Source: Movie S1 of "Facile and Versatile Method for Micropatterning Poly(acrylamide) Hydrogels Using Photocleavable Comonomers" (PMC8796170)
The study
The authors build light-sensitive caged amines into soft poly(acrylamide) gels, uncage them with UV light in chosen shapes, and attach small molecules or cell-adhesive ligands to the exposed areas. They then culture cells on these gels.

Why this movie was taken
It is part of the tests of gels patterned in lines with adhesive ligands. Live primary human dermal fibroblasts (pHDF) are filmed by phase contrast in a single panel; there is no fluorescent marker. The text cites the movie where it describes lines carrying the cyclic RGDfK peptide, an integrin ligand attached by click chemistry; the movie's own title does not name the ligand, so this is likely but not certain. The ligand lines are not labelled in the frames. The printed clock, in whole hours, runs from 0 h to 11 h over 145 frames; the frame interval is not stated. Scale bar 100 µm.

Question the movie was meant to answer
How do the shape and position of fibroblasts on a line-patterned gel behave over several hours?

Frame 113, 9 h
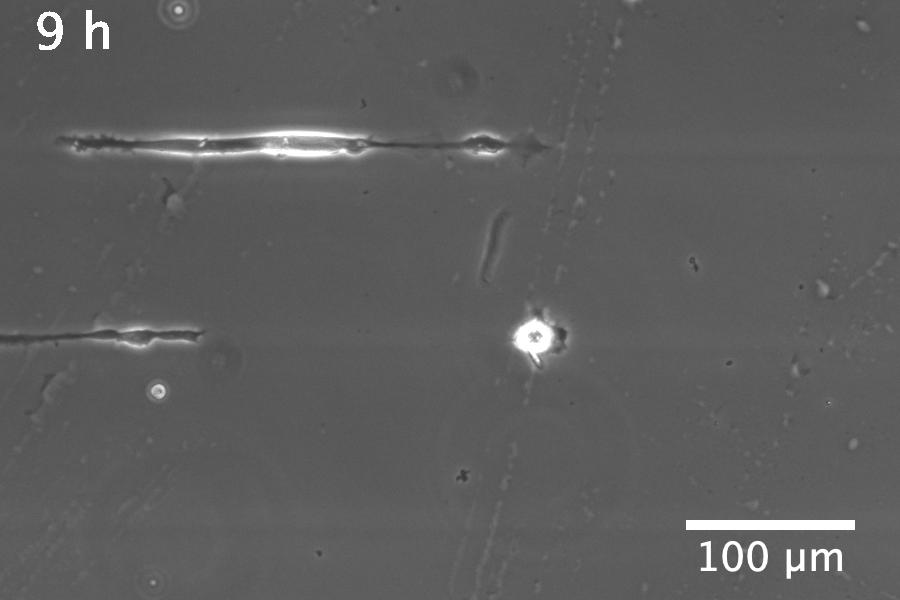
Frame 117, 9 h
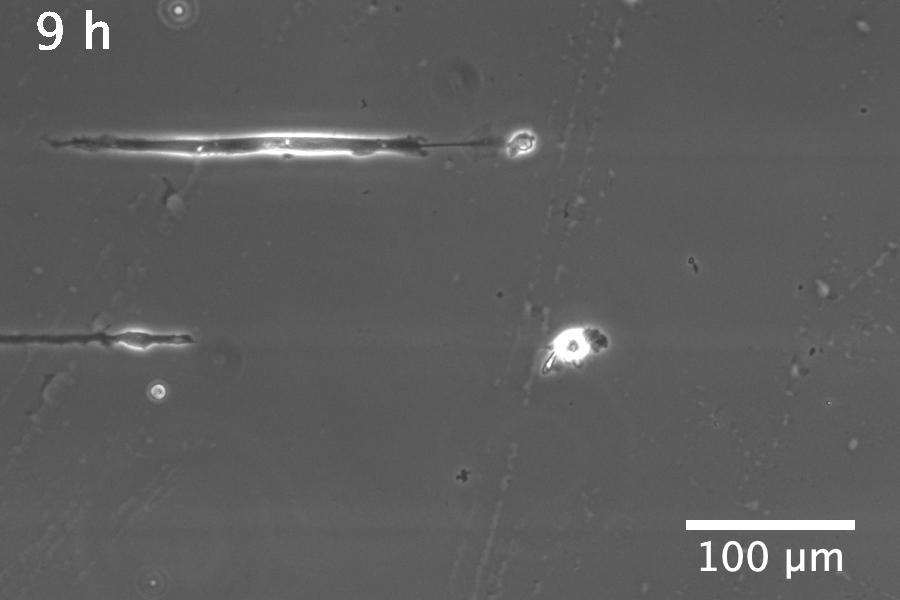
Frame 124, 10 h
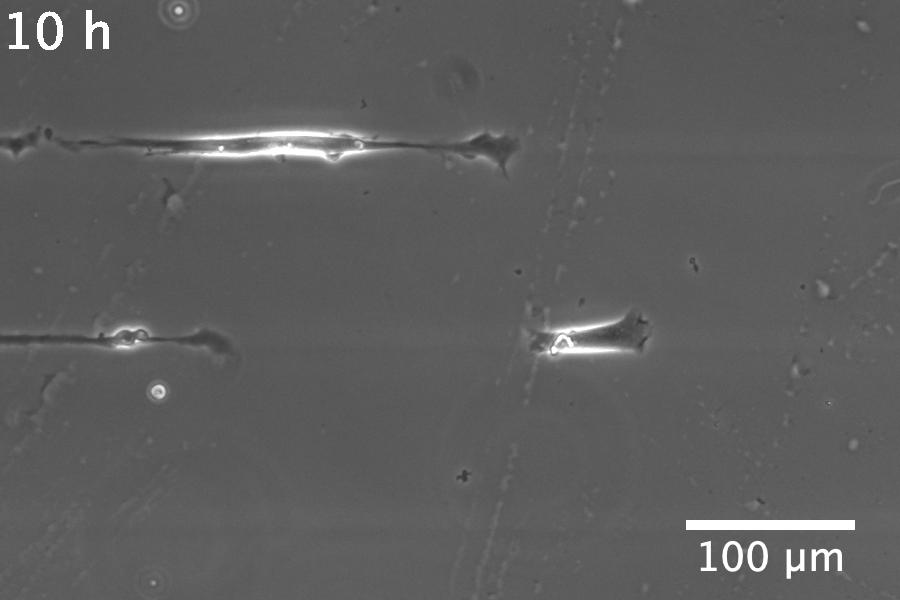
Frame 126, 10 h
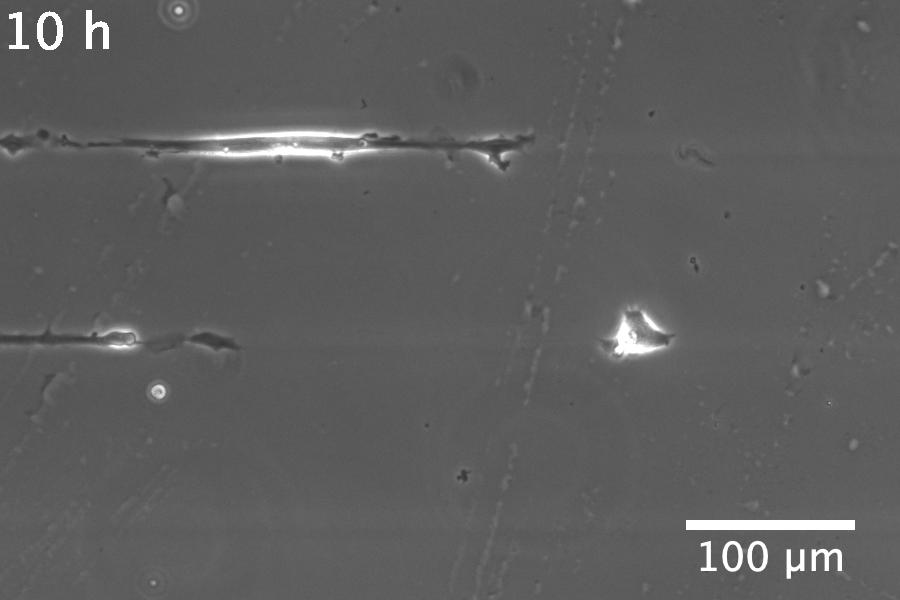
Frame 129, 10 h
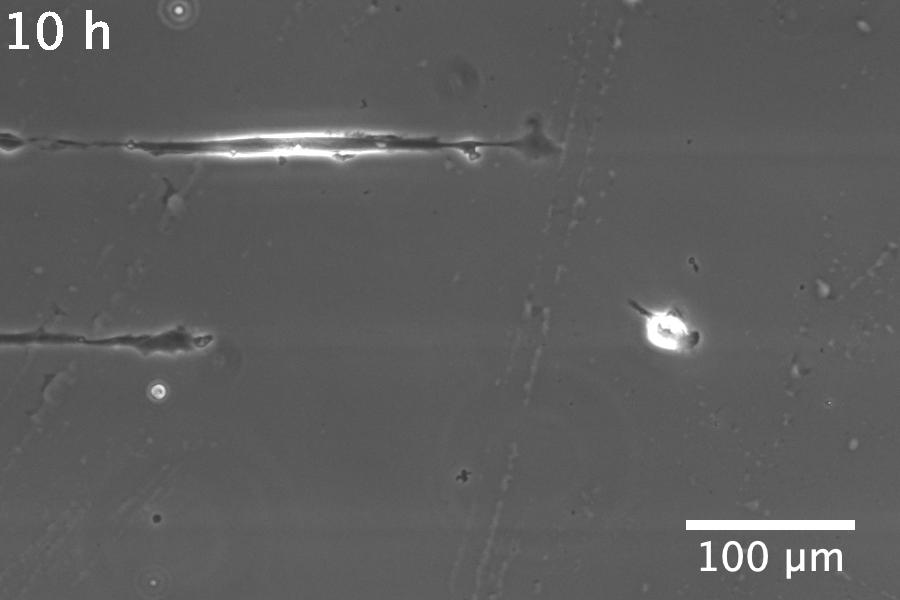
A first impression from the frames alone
Quasi-regular cycles of slow spreading and single-step recoil, like a relaxation oscillator. Seen, with the notes: sudden releases fall at about frames 113, 117, 125, 129, 136, 140 and 145, with a strand release at 132. Many intervals are 3-5 frames, roughly 15-25 min if a frame is about 5 min. Each cycle is several frames of gradual lengthening, then loss of tens of micrometres in one step, often to a sphere. Cells that slip along adhesive lanes are known from other work. The apparent period and near-complete rounding in each cycle have not been addressed in the notes. Inference: adhesions may fail once tension or length reaches a threshold, with the time to re-spread setting the period. The number of cycles is small, the noted frames may have been chosen around events, and the recoil itself is not time-resolved.

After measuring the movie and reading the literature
Fibroblast crawls by repeatedly snapping its rear free
Late in the film one fibroblast on an adhesive stripe re-spread for mostly 15-25 minutes and then lost 20-46 micrometres of length between two 5-minute frames, in 8 of 9 such events by letting go at its rear while its front moved on; this looks like known stop-and-go crawling, and whether it keeps a rhythm of its own cannot be settled from one cell.

The count comes first: one cell, ten clear releases from frame 103 to 145. No tension, adhesion or myosin was measured, and the other two movies are too short to test repetition. Cause is therefore untested.

What is seen is clear. The clock gives 5 min per frame. The lower fibroblast re-spreads over several frames and then, between two frames, shortens by 20-46 um (72 um at frame 103), to a near-sphere in six of ten events. Seven of the first reader's eight events hold; 132 is a 6.5 um strand release, and 103, 107 and 110 were missed. Three isolated releases came earlier, at 41, 60 and 63.

The events are polar. In eight of nine clear releases after 103 the rear jumps forward while the front gains 5-17 um, and the front advances about 1 um/min. Of 197 um of midpoint travel, 194 um falls in the release steps, although losing a rear moves a midpoint by construction. Two events do not fit: at 140 the front lets go and at 103 both ends do. I read the whole as stick-slip crawling, like the 'moving oscillatory' state of cells on adhesive lanes and related to slingshot migration in soft fibres.

Whether there is an oscillator cannot be told. Fully memoryless release is rejected (p = 0.003), but a short recovery after each release is enough to explain the spacing. That recovery was chosen from the same data, so this is a consistent account, not a proof of chance. A clock with half a frame of jitter would have been detected in 98% of simulations, one with a full frame in only 33%. The argument against a tight clock depends largely on one 8-frame interval. Frames of 76 um or more are followed by release in five of six cases, which favours a late-phase threshold; but the cell also held 75-78 um for several frames before 125. One threshold for the whole movie is contradicted, since longer lengths were held for hours before 103.

Release became more frequent and peak length fell, so weaker adhesion or photodamage may contribute. Outside disturbance shows no significant excess in the late events, but frame 41, when both cells recoiled, may be one. The third cell was 99 um or more away.

The source paper says only that cells elongated and migrated along the lines; Figures 4, 5 and 6 and the supplement add nothing on this. What remains new is a case in a primary fibroblast on a soft gel line with strong rounding, and an unopened primary paper may already cover it.

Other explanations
1. Relaxation oscillator with a late-phase tension or length threshold (about 20%; may coexist with stick-slip, as its engine). For: 8 of 10 intervals are 3-4 frames and one is 5; a recovery time is clear; hazard rises from 3/10 at lag 2 to 5/7 at lag 3; 5 of 6 frames at 76 um or more precede a release. Against: the 8-frame interval, during which the cell held 75-78 um; hazard does not keep rising (0 of 2 at lags 5-6); weak autocorrelation. Frames 5 min apart limit the test.
2. Falling adhesion or cell damage (phototoxicity, weak ligand), about 25% as a contributor. For: releases per 36 frames go 0, 3, 2, 8 (132 included); peak length falls; last frame is rounded. Against: the cell re-spread after 9 of 9 earlier clear releases from 103 on, and the upper cell stays spread.
3. Outside disturbance (flow, stage, refocus): about 5% for the late series, about 40% for frame 41, when both cells recoil together with debris drifting past in 38-40. Late events: drift 0.33 vs 0.25 px (p = 0.29) and upper-cell change 3.10 vs 2.88 (p = 0.21) are slightly higher at releases but not significant; third cell p = 0.94. With 11 events a weak effect could be missed.
4. Contact repulsion from the third cell: gap 99-147 um over frames 98-106; <3%.
5. Attempted mitosis: repeated re-spreading, no division; <2%.
6. Editing or segmentation artefact: even clock, events visible by eye; <1%.

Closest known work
Nearest opened: PMC11062138 (review of 1D mesenchymal migration, passages). It describes a 'moving oscillatory' state in which 'the back edge oscillates while the front moves almost steadily', with spontaneous transitions from spread states, citing Guetta-Terrier 2015, Monzo 2016, Hennig 2020, Ron 2020, Amiri 2023. Same: adhesive lane, steady front, oscillating rear, spontaneous onset. Left as possibly new: a primary skin fibroblast on a soft gel line (ligand probably RGD), near-spherical collapse in 6 of 10 releases; the review's examples are MDA-MB-231 cells on fibronectin, and rounding and interval statistics were not in the passages read.
PMC6414652 (opened, passages): slingshot migration in soft fibre matrices; rear adhesion failure, sudden recoil, 58.7 um net translocation, contractility-dependent. Differs: 3D fibres, energy stored in the matrix.
PMC4361054 (opened, passages): fibroblasts on fibres that contract and expand; no single-step rounding in the passages read.
PMC7380942 (abstract only): Rho waves coupling front and rear.
Hennig 2020 (stick-slip on 1D lines; title from memory): probably the closest primary paper, not opened (the PMC id I tried, from memory, was not in the collection). It could remove what I leave as new.

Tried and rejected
One length threshold for the whole movie (contradicted). A tight 4-frame clock (disfavoured, chiefly by one 8-frame interval). Stage shock or refocus for the late events (no significant excess, low power). Frame 132 as a full recoil (6.5 um). Contact with the third cell (gap 99-147 um). Interval against previous drop or post-recoil length: correlations 0.28 and -0.29, too few events. Upper-cell tip tracking: gives many jumps in both directions because its thin strand crosses the detection threshold; not usable as a control, so the upper-cell statement rests on viewing. The sawtooth surrogate test printed in a check mixed scales and is discarded. A check's 'early events' (44, 52, 55 and so on) are scale errors. Lengths in um of checks discarded.

